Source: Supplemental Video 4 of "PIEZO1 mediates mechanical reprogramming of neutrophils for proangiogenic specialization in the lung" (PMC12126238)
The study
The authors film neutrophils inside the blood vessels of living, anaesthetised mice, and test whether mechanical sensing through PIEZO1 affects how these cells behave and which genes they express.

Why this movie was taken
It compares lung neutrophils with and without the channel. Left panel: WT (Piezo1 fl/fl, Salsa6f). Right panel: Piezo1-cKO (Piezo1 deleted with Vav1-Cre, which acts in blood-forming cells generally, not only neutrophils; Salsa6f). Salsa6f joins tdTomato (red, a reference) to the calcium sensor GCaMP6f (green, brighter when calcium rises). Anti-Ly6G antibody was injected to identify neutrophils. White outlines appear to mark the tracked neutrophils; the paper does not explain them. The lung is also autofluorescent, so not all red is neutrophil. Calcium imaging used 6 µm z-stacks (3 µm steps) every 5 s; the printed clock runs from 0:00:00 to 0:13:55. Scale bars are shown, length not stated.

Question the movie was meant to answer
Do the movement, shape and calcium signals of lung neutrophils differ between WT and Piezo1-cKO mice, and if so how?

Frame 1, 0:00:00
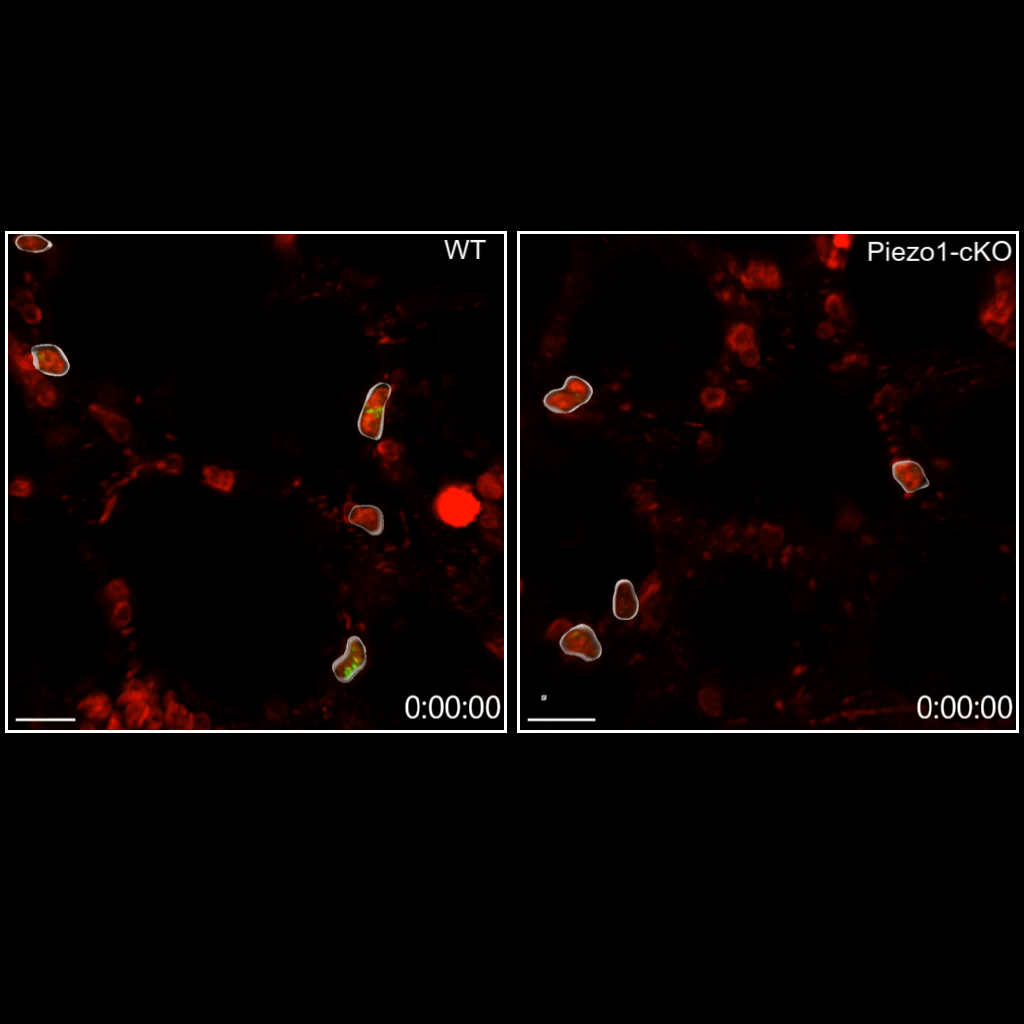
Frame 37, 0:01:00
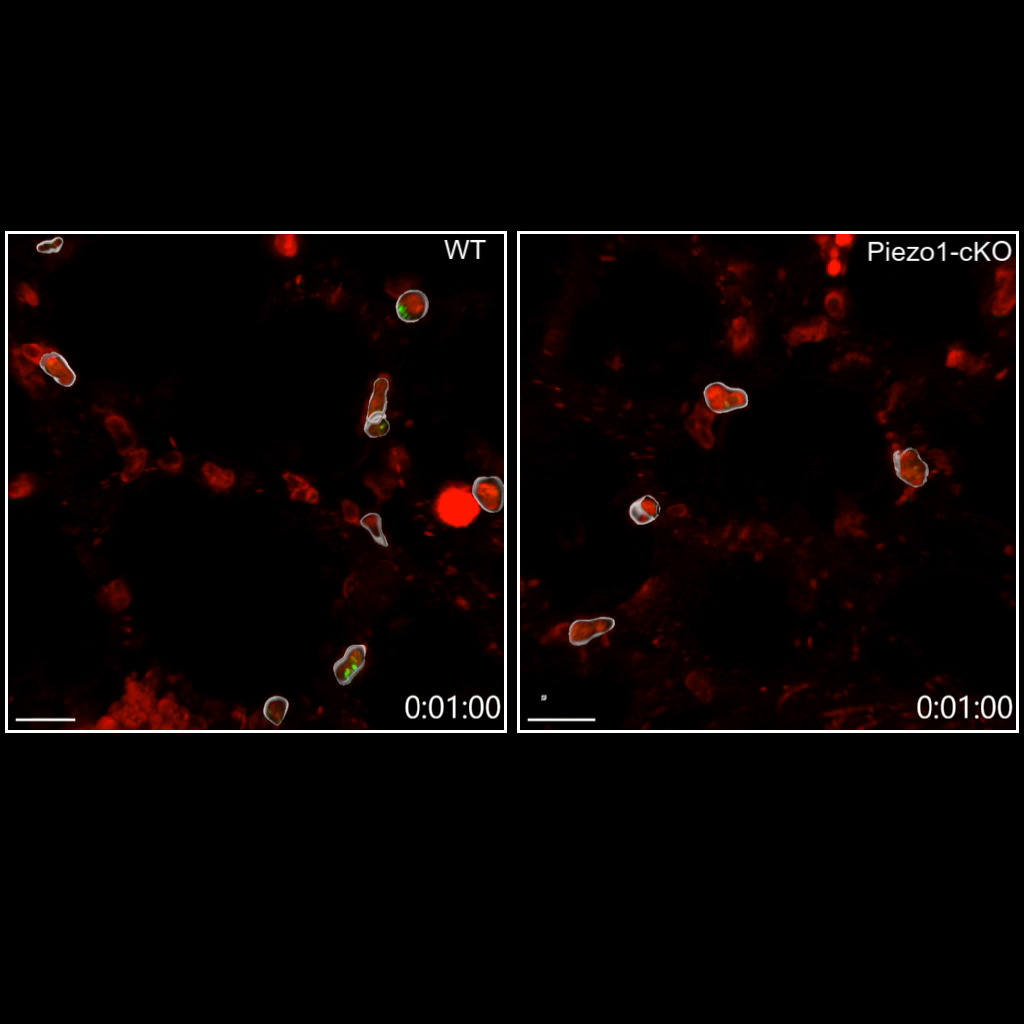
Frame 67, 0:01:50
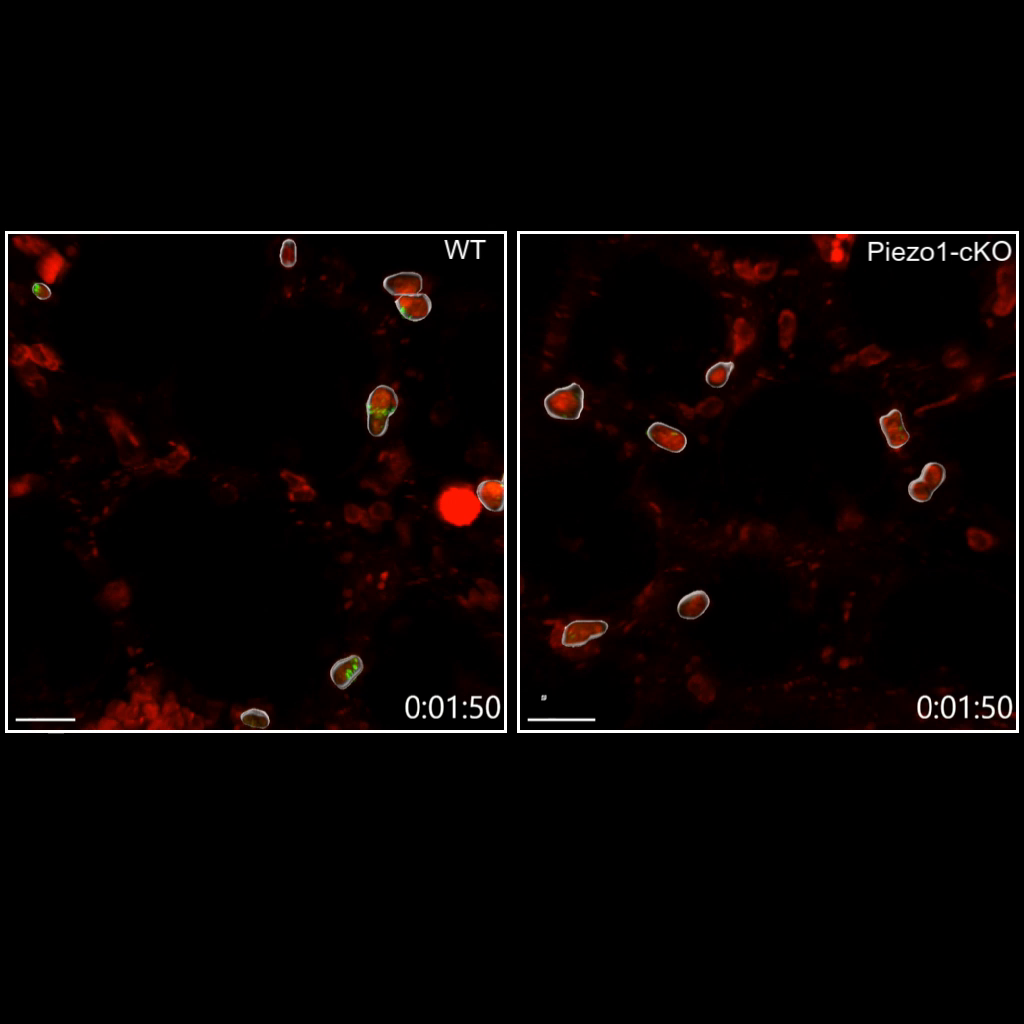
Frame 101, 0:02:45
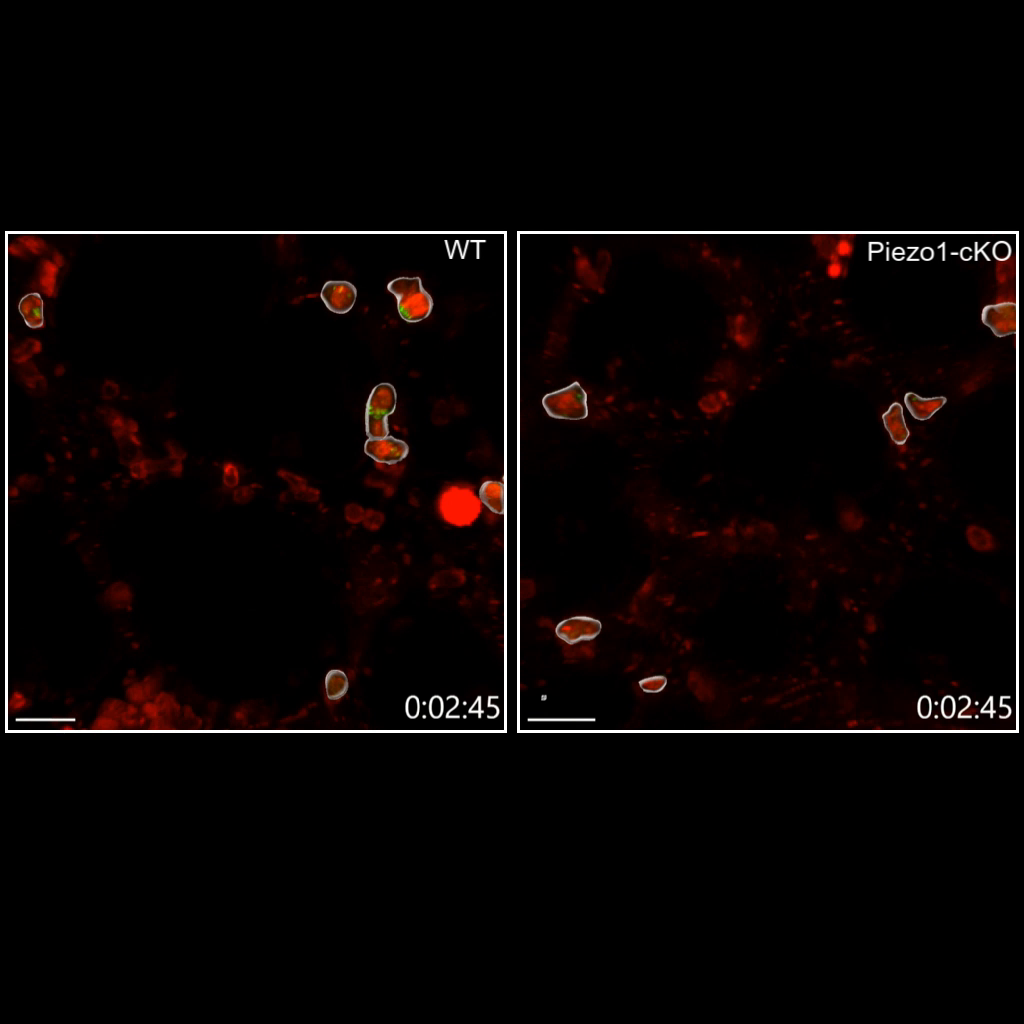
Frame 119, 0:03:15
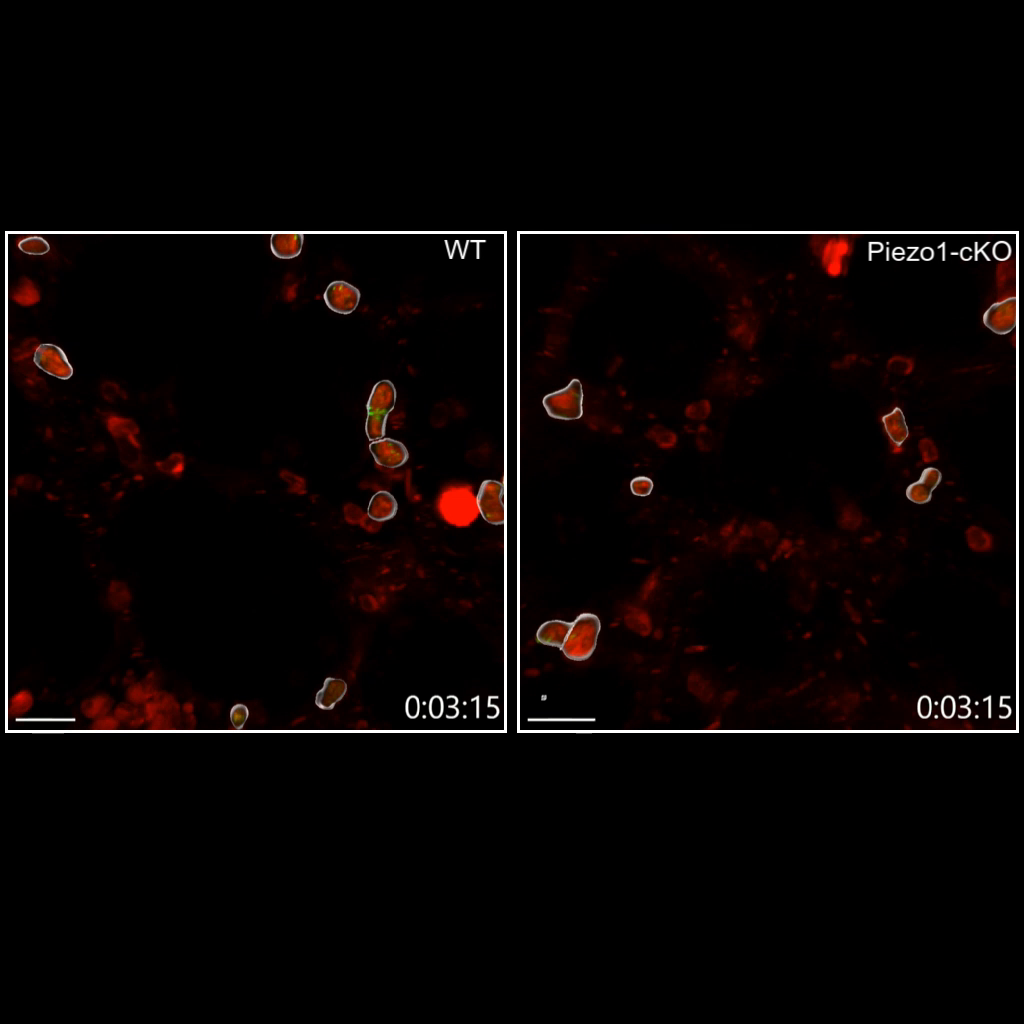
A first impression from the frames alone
A transverse, dotted GCaMP6f-channel band stays at one tissue position for almost 10 min while neutrophils reshape and exchange over it. Seen: the band crosses the waist, middle, lower tip or upper part of whichever outlined body lies there, and the cells move relative to it. The earlier count was positive in 82 of 83 clearly covered scans. Known: elastin and other wall tissue can autofluoresce; PIEZO1 can respond locally to membrane tension. Inference: this is a property of a place. It is either wall tissue seen through the outline mask or a fixed spot that raises local calcium in each cell. A cell-intrinsic polarised domain fits poorly. Either answer affects how WT calcium should be scored.

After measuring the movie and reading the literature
A fixed green stripe mimics neutrophil calcium signal
At one spot in one mouse's lung, a bright green stripe that looks like a calcium signal inside neutrophils stays put for almost ten minutes while the cell bodies slide and change shape over it, so it is more likely glowing wall tissue showing through the cell outline than cell calcium, although the unmasked image that would prove this is not in the file.

What could not be tested comes first. Green is shown only inside tracked cells, so nobody can see from this file whether the stripe shines when no cell is there. No reporter-free lung or matrix channel is available.

What is seen: at one site in the single WT field, a dotted green stripe crosses whatever outlined neutrophil lies there. It is hot in 89 of 91 scans in which the mask covers the site, up to 0:09:50. In 86 measurable scans it keeps its place while the cell centroid ranges over 28 pixels (detrended slope 0.018, r=0.07), falling anywhere from 0.15 to 1.05 of cell length. Where masks reach further right, the line continues in 16 of 18 scans, then fades (6 of 11). Its dot pattern is kept between most adjacent epochs, better than mirror-image controls in all five pairs, but weakly in the first (0.27).

The first reader's 'exchange' is only partly confirmed. Mask continuity breaks five times up to scan 20 and never after, so most of the record may be one resident.

The cause is inferred. The Methods describe a Coloc channel made for tracked cells, to avoid lung autofluorescence. It would remove tissue beside a cell, not tissue above or below it (inference). In liver and spleen, unmasked, fixed tissue structure is visible in the green channel, and elastin is a known two-photon emitter in alveolar walls. I put masked-through wall tissue at this site at 0.75.

Measurements against it: simple addition predicts a band-on-body slope of +1, but I found -0.76 (-1.43 to 0.44); scan-to-scan differences (-1.07 to 1.42) allow it. A proportional calcium signal, about +4, is excluded. During the whole-cell rise at scans 98-99 the stripe did not brighten. It creeps about 5 pixels, beyond local tissue shift. Scan 59 has a fully outlined cell with no stripe; its green is at red-bleed level, like two other brief passers, so its green layer is probably missing. That rule is imperfect: 90 of 123 briefly seen objects do have green. Band brightness also correlates with waist ratio (r=-0.45), although waisted and unwaisted means match. A local calcium point stays at 0.12.

Consequence, for this field only: the site holds 52% of the brightest masked WT pixels and raises local green/red 1.47-fold in display units. The paper averages each tracked cell, so such signal would enter. Nothing here tests Fig 3B, which pools five mice per group. The source paper names the autofluorescence risk; the remainder is a scoring caution, not new biology.

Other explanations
1. A fixed wall spot that raises calcium locally in the cell over it: 0.12. For: frequent waist at the band, waist ratio correlates with band (r=-0.45). Against: mean brightness equal in 19 waisted (135) and 68 unwaisted (133) scans; width r=0.10; not proportional to body green. A pixel-sharp line for 10 min fits free calcium poorly (inference).
2. Immobile object other than wall matrix (stuck cell fragment, macrophage granules, adherent platelet) over or under the cell: 0.09. Not separable here; would be the same masking artefact.
3. Cell-intrinsic domain in a long-lived resident: 0.04. For: no clear exchange after scan 20. Against: slope 0.018 on cell position over 28 px of centroid range.
4. Compression noise: rejected; band peaks about 110-206, green-free cells 24 or less.
Scan 59 as counter-example: probably uninformative, as its green layer looks absent. Support is partial: 33 of 123 outlined objects without overlap in adjacent scans lack green against 4 of 652 with overlap, but 90 of the 123 do have green, so a brief appearance alone is not the rule. If its green is genuine, it counts against wall tissue.

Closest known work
PMC12126238 (source; opened): names lung autofluorescence and masks to tracked cells; what is left is only the observation that a fixed signal remains inside the masks at one site.
PMC13419584 (opened by keyword): Salsa6f neutrophils in mouse lung after LPS, whole-cell G/R vs perimeter; no place-fixed band in passages read.
PMC8311669 (opened by keyword): elastin two-photon autofluorescence and collagen SHG outline human alveolar walls; same candidate source, no calcium reporter or mask.
PMC11217425 (not opened, abstract): PIEZO1 calcium depends on micropipette geometry; nearest to rival 1, in vitro.

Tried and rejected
First masks dropped most cells (3 usable scans); a check correlations discarded, masks rebuilt. A check returned nothing. Searching for the band after scan 118 fails because green is not displayed outside tracked cells (E 15 or less). A cell just right of the site at scans 147-152 looked like a late recurrence: hot in scans 147-148 (115, 94), not in 151 (26), so not claimed. Earlier pattern correlations that allowed shifts are optimistic; mirror-controlled values replace them. My first reading of the brightness slope as support for tissue was too strong: it excludes proportionality, but does not show simple addition. WT vs cKO hot pixels (5.0% vs 1.0%) not read as biology: one field each, unknown scaling. Spleen map blurred by drift.

